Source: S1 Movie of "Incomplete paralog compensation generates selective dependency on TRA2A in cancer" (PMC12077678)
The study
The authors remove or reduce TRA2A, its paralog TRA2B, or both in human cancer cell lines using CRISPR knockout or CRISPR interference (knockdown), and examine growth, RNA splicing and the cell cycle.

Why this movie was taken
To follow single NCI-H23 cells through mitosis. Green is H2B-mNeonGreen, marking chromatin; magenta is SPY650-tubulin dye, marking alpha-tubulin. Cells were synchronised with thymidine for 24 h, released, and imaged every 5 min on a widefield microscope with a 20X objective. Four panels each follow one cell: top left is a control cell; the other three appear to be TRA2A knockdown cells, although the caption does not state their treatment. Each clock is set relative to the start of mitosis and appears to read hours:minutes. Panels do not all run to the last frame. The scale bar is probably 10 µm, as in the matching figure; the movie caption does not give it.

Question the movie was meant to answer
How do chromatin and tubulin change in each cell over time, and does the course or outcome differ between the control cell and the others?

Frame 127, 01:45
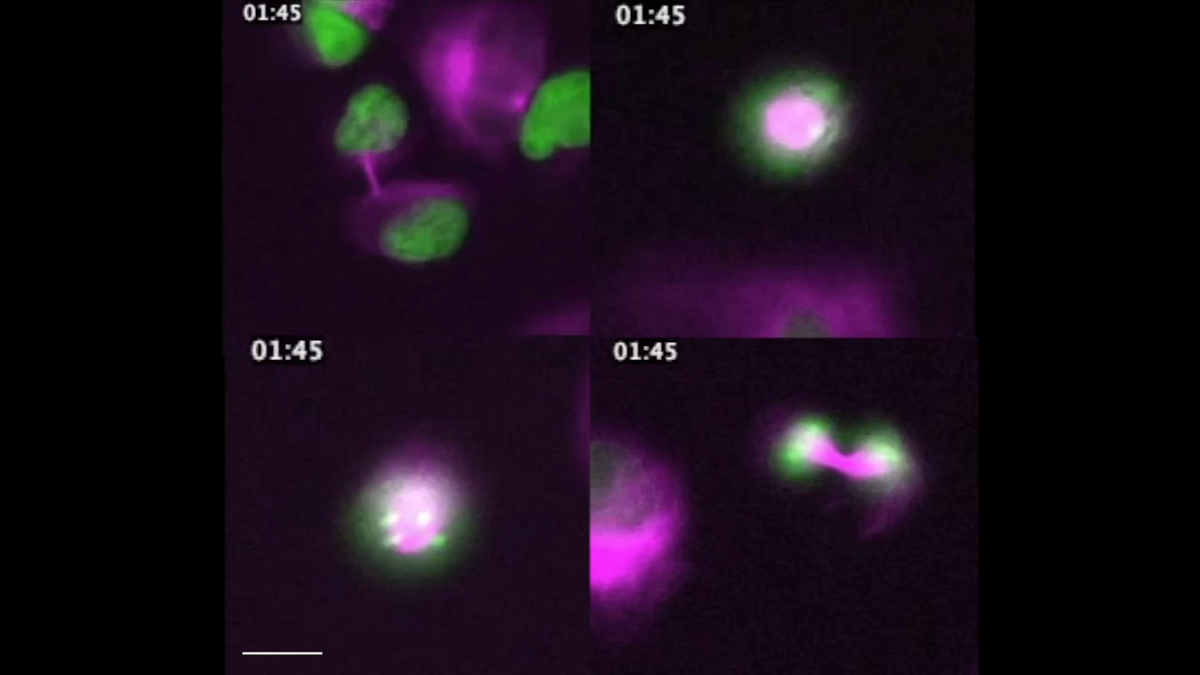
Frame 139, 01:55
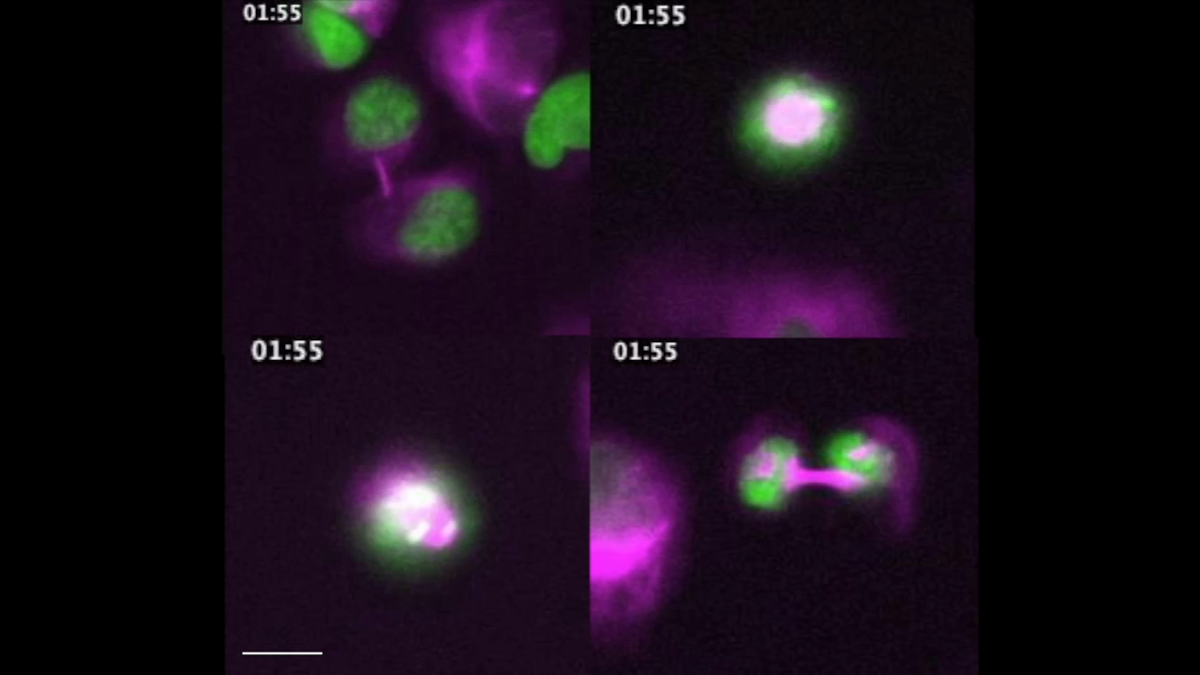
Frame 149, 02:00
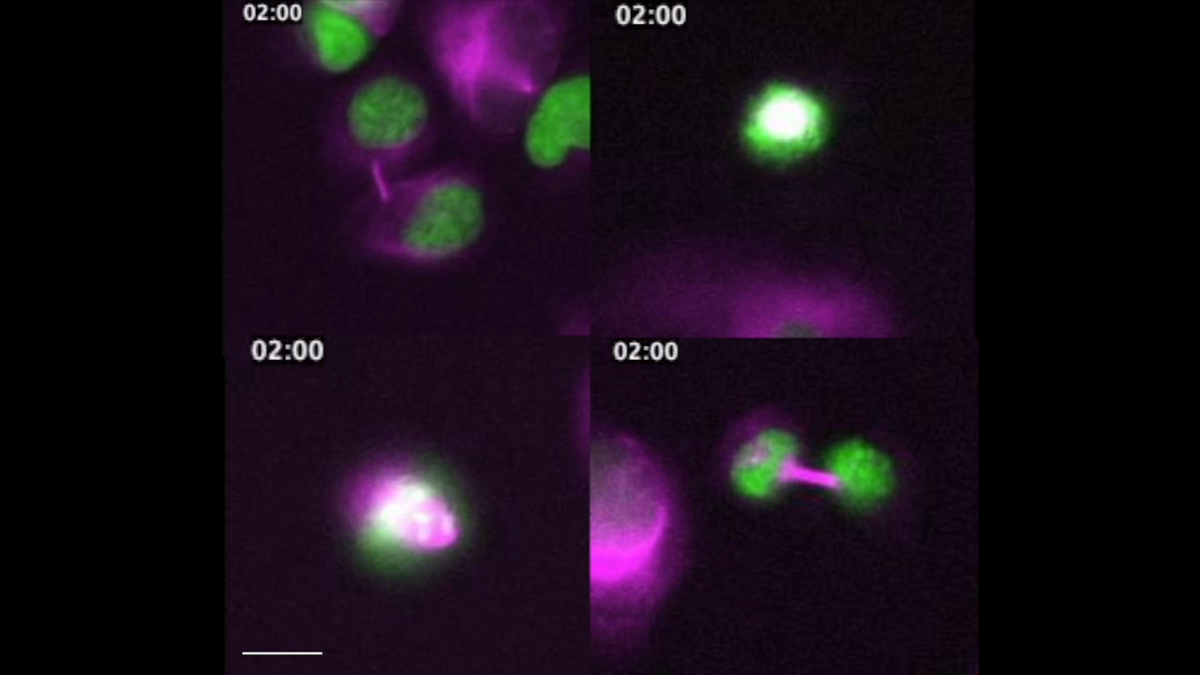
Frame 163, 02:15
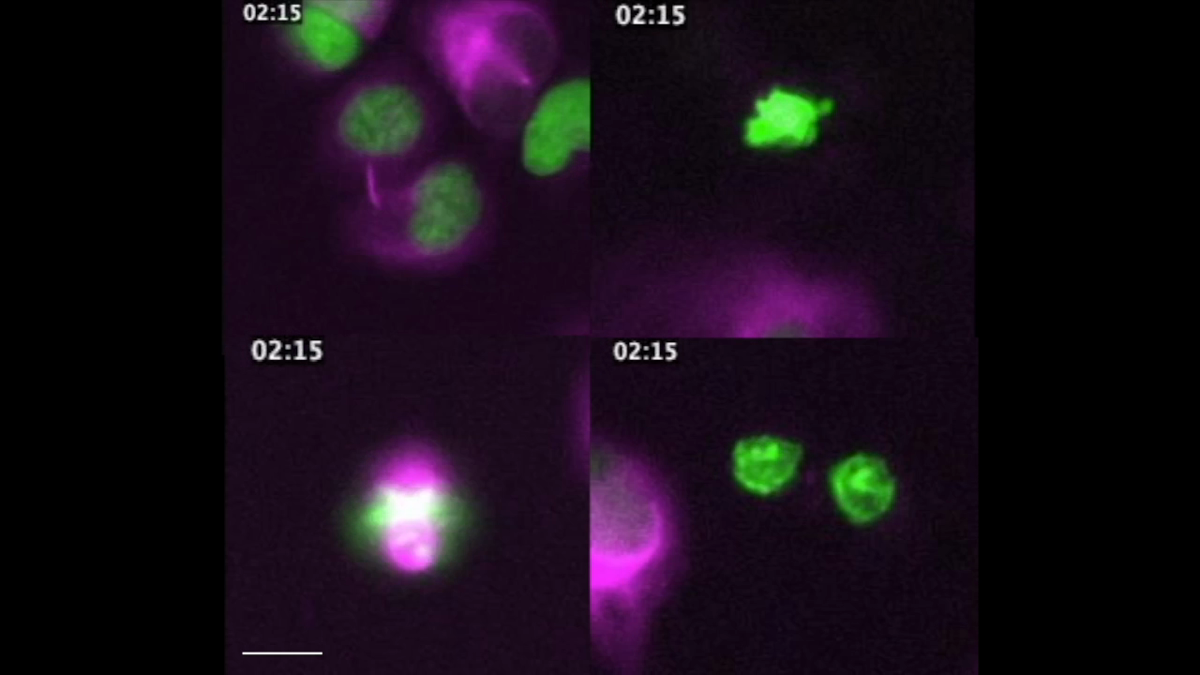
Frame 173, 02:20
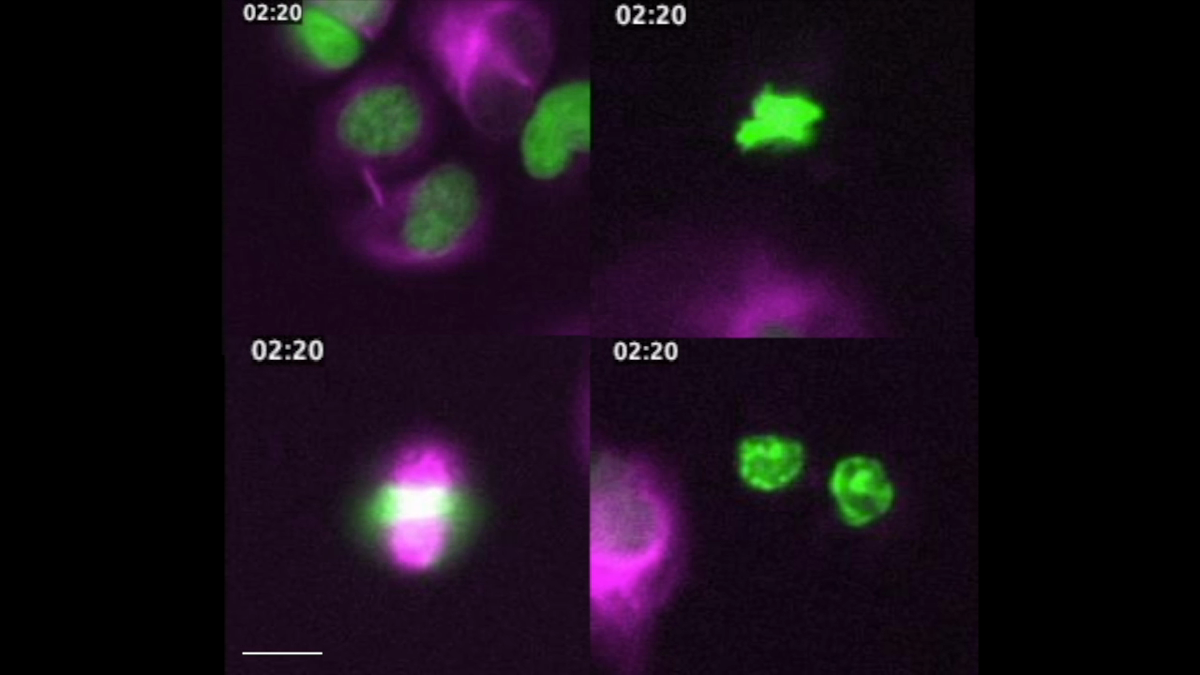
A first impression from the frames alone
Microtubule loss begins at nearly the same cell-relative time in an arrested cell and in a cell that had already divided. Seen: the top-right spindle contracts at 02:00 and its tubulin is nearly gone by 02:15. The lower-right daughters lose cytoplasmic tubulin at 02:00 and 02:05, although that cell had entered anaphase about 25 minutes earlier. The control keeps its arrays over the same interval. Inference: the trigger may run from mitotic entry, or from damage carried into mitosis, and not depend on whether the checkpoint is satisfied. The lower-left cell, which collapses only from about 03:20, shows that the timing is not fixed. Clocks are cell-relative, so a shared real-time insult in one field (light, medium, focus) is also possible.

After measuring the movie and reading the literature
Two cells die at similar times, probably coincidence
Two dying cells, one stuck in early division and one just divided, lose their microtubule signal at the same movie clock time, but re-timing them from nuclear breakdown opens a gap of about 10 minutes and a third cell dies over an hour later, so three cells give no support for a shared death timer.

Not testable here: real acquisition times, shared fields and a larger set of deaths. Any timer claim needs these, so it stays unsupported.

Three NCI-H23 cells, labelled TRA2A knockdown in Fig 5E, die in this movie: one in prometaphase (top right), one in metaphase (lower left) and one soon after anaphase (lower right). The first reader saw that 2 of the 3 lose tubulin at almost the same clock time, and suggested a trigger running from mitotic entry whether or not the checkpoint is satisfied.

The losses are real in 3 of 3. Top right falls from about 1035 units to 595 at 02:00 and 150 at 02:15. Lower right falls from 1057 at 01:55 to 529 at 02:00 and 112 at 02:05, right daughter first and bridge last. Neighbours and the one control keep their signal, which argues against bleaching or focus.

The match is looser than the clock suggests. Envelope breakdown comes between 00:10 and 00:15 in top right, but between 00:20 and 00:25 in the other two. Timed from it, top right outlasts lower right by about 9 min at onset (4-14 with sampling error) and 12 min at half-loss (7-17). Fig 5E's own zeros, matched by eye, give 14 and 17 min, less 5 if its last top-right time is the correct one. The onset may thus still be close, which counts against dismissing it outright. But 1 of 3, lower left, is about 70-80 min later, and under assumed windows three deaths give some pair within 10 min 30-42% of the time. The cells were also picked to illustrate stages.

They do not collapse alike. In 2 of 2 undivided cells chromatin shrinks as tubulin falls. In the 1 divided cell, tubulin goes first and nuclei begin to shrink 10-15 min later. A re-forming nucleus may explain this (untested).

The paper already states that cells die at various stages throughout and after mitosis, plots the stage at death and prints these cells' times in Fig 5E. Fig 6 and S6 add no imaging. Outside it, PMC3006339 argues that death and exit are independent processes with wide spread, in drug-arrested cells. What remains is an unmade comparison of time from envelope breakdown to death in divided and undivided cells.

A background test for a shared field gave some positive correlations between panels, but its own control was weak, so it decides nothing. Seen: loss, times, stage. Untested: cause, apoptosis, timer.

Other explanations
1. Timer from mitotic entry, indifferent to the checkpoint. For: 2 of 3 cells within 4-14 min at onset. Against: 1 of 3 is about 70-80 min later; n=3 selected cells. About 8%.

2. Damage carried into mitosis, expressed at a variable time. For: the knockdown raises mitotic death from about 14% to 41% (bars of Fig 5D read by eye). Untested in these cells. It is a cause, compatible with the best explanation, and predicts no fixed time.

3. Shared real-time insult (light, medium, focus) in one field. The needed test, absolute times, cannot be run. For: a LR-LL background correlation of 0.81 at +5 min and 0.67 at zero lag, and TR-C 0.42 at zero lag. Against: LR-LL fell to 0.21 at zero lag without the first 40 min; neighbours in the same panels keep tubulin; sister cells fail one sample apart. The test is weak: within-panel halves, the positive control, gave only r 0.13-0.52, several at non-zero lag. About 7%.

4. Tubulin dye or light toxicity. For: taxane-based tubulin probes can be toxic (PMC12701065) and strong light prolongs mitosis (PMC10620154, a check, where no deaths were seen). About 14% of control mitotic cells also die (Fig 5D). Against: more deaths in the knockdown. May contribute; about 10% as main cause.

5. Dye loss through a leaky membrane instead of microtubule disassembly: not separable here, and it changes the word 'microtubule', not the timing.

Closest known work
PMC12077678 (source, opened): same cells, death at any stage of mitosis and after it, times printed in Fig 5E. Left over: nobody compares time from envelope breakdown to loss in divided and undivided cells, and this movie has only 1 divided and 2 undivided.

PMC3006339 (opened; nearest outside paper): in drug-arrested cells, death and mitotic exit behave as kinetically independent competing processes with large cell-to-cell spread. Same: death clock separate from exit. Differs: anti-mitotic drug, hours-long arrest, no normal division.

PMC10764939 (opened): single-cell time from mitotic entry to apoptosis; BCL-XL and BCL2 also restrain apoptosis in the unperturbed cycle. Differs: no splicing factor; no divided/undivided pairing in passages read.

PMC7919097 (opened): splicing-factor depletion, sororin intron retention, cohesion failure, death. Differs: other factors; no death timing in passages read.

PMC4868679 (abstract only): Mcl-1 as a mitotic death timer.

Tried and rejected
My first draft called the coincidence an artefact of clock zero and gave a gap of 12-17 min; re-checking breakdown frames and loss thresholds shows the onset gap may be only 4-14 min, so I withdrew 'artefact'. The first draft also said chromatin compacts 40 min after tubulin loss; that is when area passes 75%, while shrinkage starts about 10-15 min after. Background cross-correlation to detect a shared field: positive control weak, so no power. Chromatin bridge in the lower-right cell (green threads 01:45-02:00): not relied on, since strong tubulin also leaves a faint green image in the neighbour. Bleaching or display scaling: rejected by neighbours and control. Searches on post-mitotic death and apoptotic microtubule loss found nothing closer. Checks were script failures.

